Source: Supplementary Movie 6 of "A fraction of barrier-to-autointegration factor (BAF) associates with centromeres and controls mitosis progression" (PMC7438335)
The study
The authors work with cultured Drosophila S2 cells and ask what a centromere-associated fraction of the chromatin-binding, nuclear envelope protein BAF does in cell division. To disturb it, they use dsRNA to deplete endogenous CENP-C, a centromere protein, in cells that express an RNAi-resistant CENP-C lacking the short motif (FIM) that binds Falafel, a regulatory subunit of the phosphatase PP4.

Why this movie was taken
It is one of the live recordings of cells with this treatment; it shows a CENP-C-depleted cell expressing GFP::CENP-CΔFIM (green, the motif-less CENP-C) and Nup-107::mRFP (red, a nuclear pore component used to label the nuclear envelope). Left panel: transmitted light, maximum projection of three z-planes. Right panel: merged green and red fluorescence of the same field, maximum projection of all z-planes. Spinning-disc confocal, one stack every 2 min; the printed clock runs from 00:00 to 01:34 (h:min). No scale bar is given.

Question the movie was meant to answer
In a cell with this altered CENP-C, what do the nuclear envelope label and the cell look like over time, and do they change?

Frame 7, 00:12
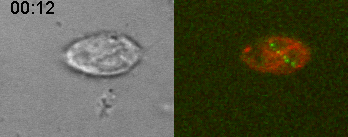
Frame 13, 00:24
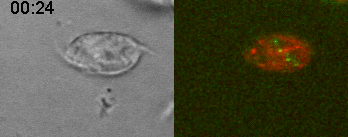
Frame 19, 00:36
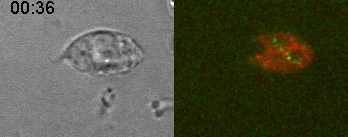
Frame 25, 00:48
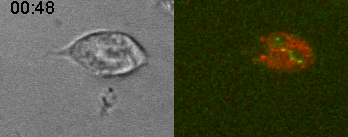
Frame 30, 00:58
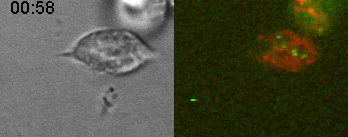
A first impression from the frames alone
A bright Nup-107 patch moves steadily from the narrow tip toward the nuclei. Seen: the patch starts almost at the narrow tip (00:08-00:10). It lies farther inward in nearly every later frame until about 00:50, crossing roughly a third of the cell length by eye. The narrow tip moves much less, and the gap to the centromere focus of the smaller nucleus shrinks to about half. The notes call it a persistent patch but do not describe this movement. Known: nucleoporins also occur outside the nucleus in annulate lamellae and cytoplasmic assemblies, and in other systems such assemblies can be moved toward the nucleus by dynein on microtubules. Inference: the loss of narrow-end label may be directed collection of nucleoporin-bearing membrane toward the envelope, not fading. Limits: one patch, its identity is assumed between frames, and the nuclei shift slightly the other way.

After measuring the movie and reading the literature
Nuclear-pore spot slides inward as labelled cytoplasm retreats
In one insect cell with two nuclei, a bright spot of nuclear-pore protein drifts slowly away from the cell's narrow end over about 45 minutes while the edge of the labelled cytoplasm retreats in the same direction, and the movie cannot show that the spot is being carried to the nuclei.

What cannot be tested comes first: this is one spot in one cell, with no ER, microtubule or lysosome label and only projections, so no mechanism can be shown.

The cell is a narrow S2 cell with two nuclei. The first reader saw a bright Nup-107 spot move from the narrow tip toward the nuclei and suggested directed collection of nucleoporin-bearing membrane.

The displacement is real. From frame 6 to 29 the spot shifts 21 px, about 27% of the cell's length, at 0.435±0.018 px/min, while the tip barely moves and debris is still. Details fail: relative to the nuclei only 14 of 23 steps are inward, the smaller nucleus's focus is approached by 13% rather than half, and the nuclei move the same way as the spot. The start is uncertain, because two spots in frame 5 become one in frame 6.

Directed collection is not supported. The edge of the Nup-labelled cytoplasm retreats in the same direction in 16 of 16 masked measurements (four overlapping row bands, four thresholds), including those scaled against fading. A second bright spot moves away from the nuclear foci, so 1 of 2 approaches them. The spot's flux does not rise significantly, so it does not visibly gather the label lost from the narrow end. My leading reading, at about 55%, is displacement with a retreating or reshaping cytoplasm.

Several measurements go against that reading. In its own rows the spot passes from the label edge to about 10 px inside it, mainly between frames 10 and 18. In one row band the edge hardly moves before frame 21 at two of four thresholds. Frame-to-frame coupling between spot and edge is weak. Some motion of its own is therefore likely, and transport keeps about 20%. Rigid rotation is rejected: it misplaces the spot by about 21 px.

Identity is open. The spot has no green signal. It coincides with a dark granule in frames 9-15 (2 of 99 controls as dark), a window chosen after looking; over all frames it is 3 of 99, and in frames 6-8 there is no match.

It did not repeat: 0 of 5 other movies. In Movie 5, the only one with a trackable spot, it stays near the cell edge in 45 of 49 frames tracked. Movies 1-4 were judged by eye.

The passages, Figs 6 and 7 and supplements I examined do not mention the movement. Nup107-labelled annulate lamellae that move to and join the envelope are known from HeLa cells and fly embryos, with far stronger evidence.

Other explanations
1. Directed movement of annulate lamellae or a Nup granule toward the envelope (about 20%, raised after d-g). For: the spot approaches the foci as a group and gains on the label edge. Against: the second spot goes outward; the smaller nucleus's focus is hardly approached; no fusion is seen; flux shows no gain (thirds of frames 6-29: 2298, 2321, 2421; slope 7.7±7.3 per min, range 1292-3157), so it does not visibly collect the lost label. If a pixel is ~0.2 µm (assumed; no scale given) the mean speed is ~0.09 µm/min; 2 min sampling does not exclude stop-and-go transport.

2. Other local motion, such as a lysosome or dense granule moving on its own (about 15%). Identity is a separate question from the motion. A dark transmitted-light granule sits at the spot in frames 9-15 (2 of 99 overlapping offset tracks as dark), but I picked that window after looking. Other windows: frames 6-8, 66 of 99 (no match); 6-15, 8 of 99; 16-29, 8 of 99; all 6-29, 3 of 99. Suggestive only. No green at the spot (0.0±0.8 against red 91.6), which a Nup-only structure would also give.

3. Different spots in succession (about 5% for frames 7-29; more likely at 5-6).

4. Fading alone (about 5%). Total red falls ~18% over frames 6-29, narrow-end red ~71%, but that zone is tied to the nuclei, so part of the fall is the edge and spot leaving it. The brightness-scaled edge still retreats.

5. Rigid rotation (rejected). A rigid fit to the four foci gives 8.5° and predicts the spot at (80,38); it is at (91,56), about 21 px off. Stage drift (rejected).

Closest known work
Nearest: PMC13180977 (opened by keyword). Nup107-labelled annulate lamellae in HeLa cells move along the ER and fuse with the envelope in tens to hundreds of seconds; microtubules are needed. Same: Nup107-positive spots moving inward. Differs: much faster, fusion seen, perturbations tested.

PMC4967450 (opened by keyword). In Drosophila blastoderm embryos Nup107 foci are annulate lamellae and insert into the envelope. Same organism and marker; differs: embryo, insertion shown.

PMC8716781 (opened by keyword). GFP-Nup107 granules fuse with the envelope in early G1 HeLa cells.

PMC3931630 (not opened, abstract): released red tags in lysosomes, a caution on identity.

Left as new: only that one slow, unexplained inward displacement occurs in one binucleate S2 cell.

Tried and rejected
Stage drift. Rigid rotation. Fading alone: brightness-scaled edge still retreats. Collection of lost label: no significant flux gain. Green bleed-through: none. Discarded: Movie 5 distance to green foci, because the green centroid jumps in frames 42-60; outline values after frame 30, where a neighbour touches. Corrected from my first draft: the flux range was stated too narrowly, the granule match used a window chosen afterwards, and the rotation test was only by eye.

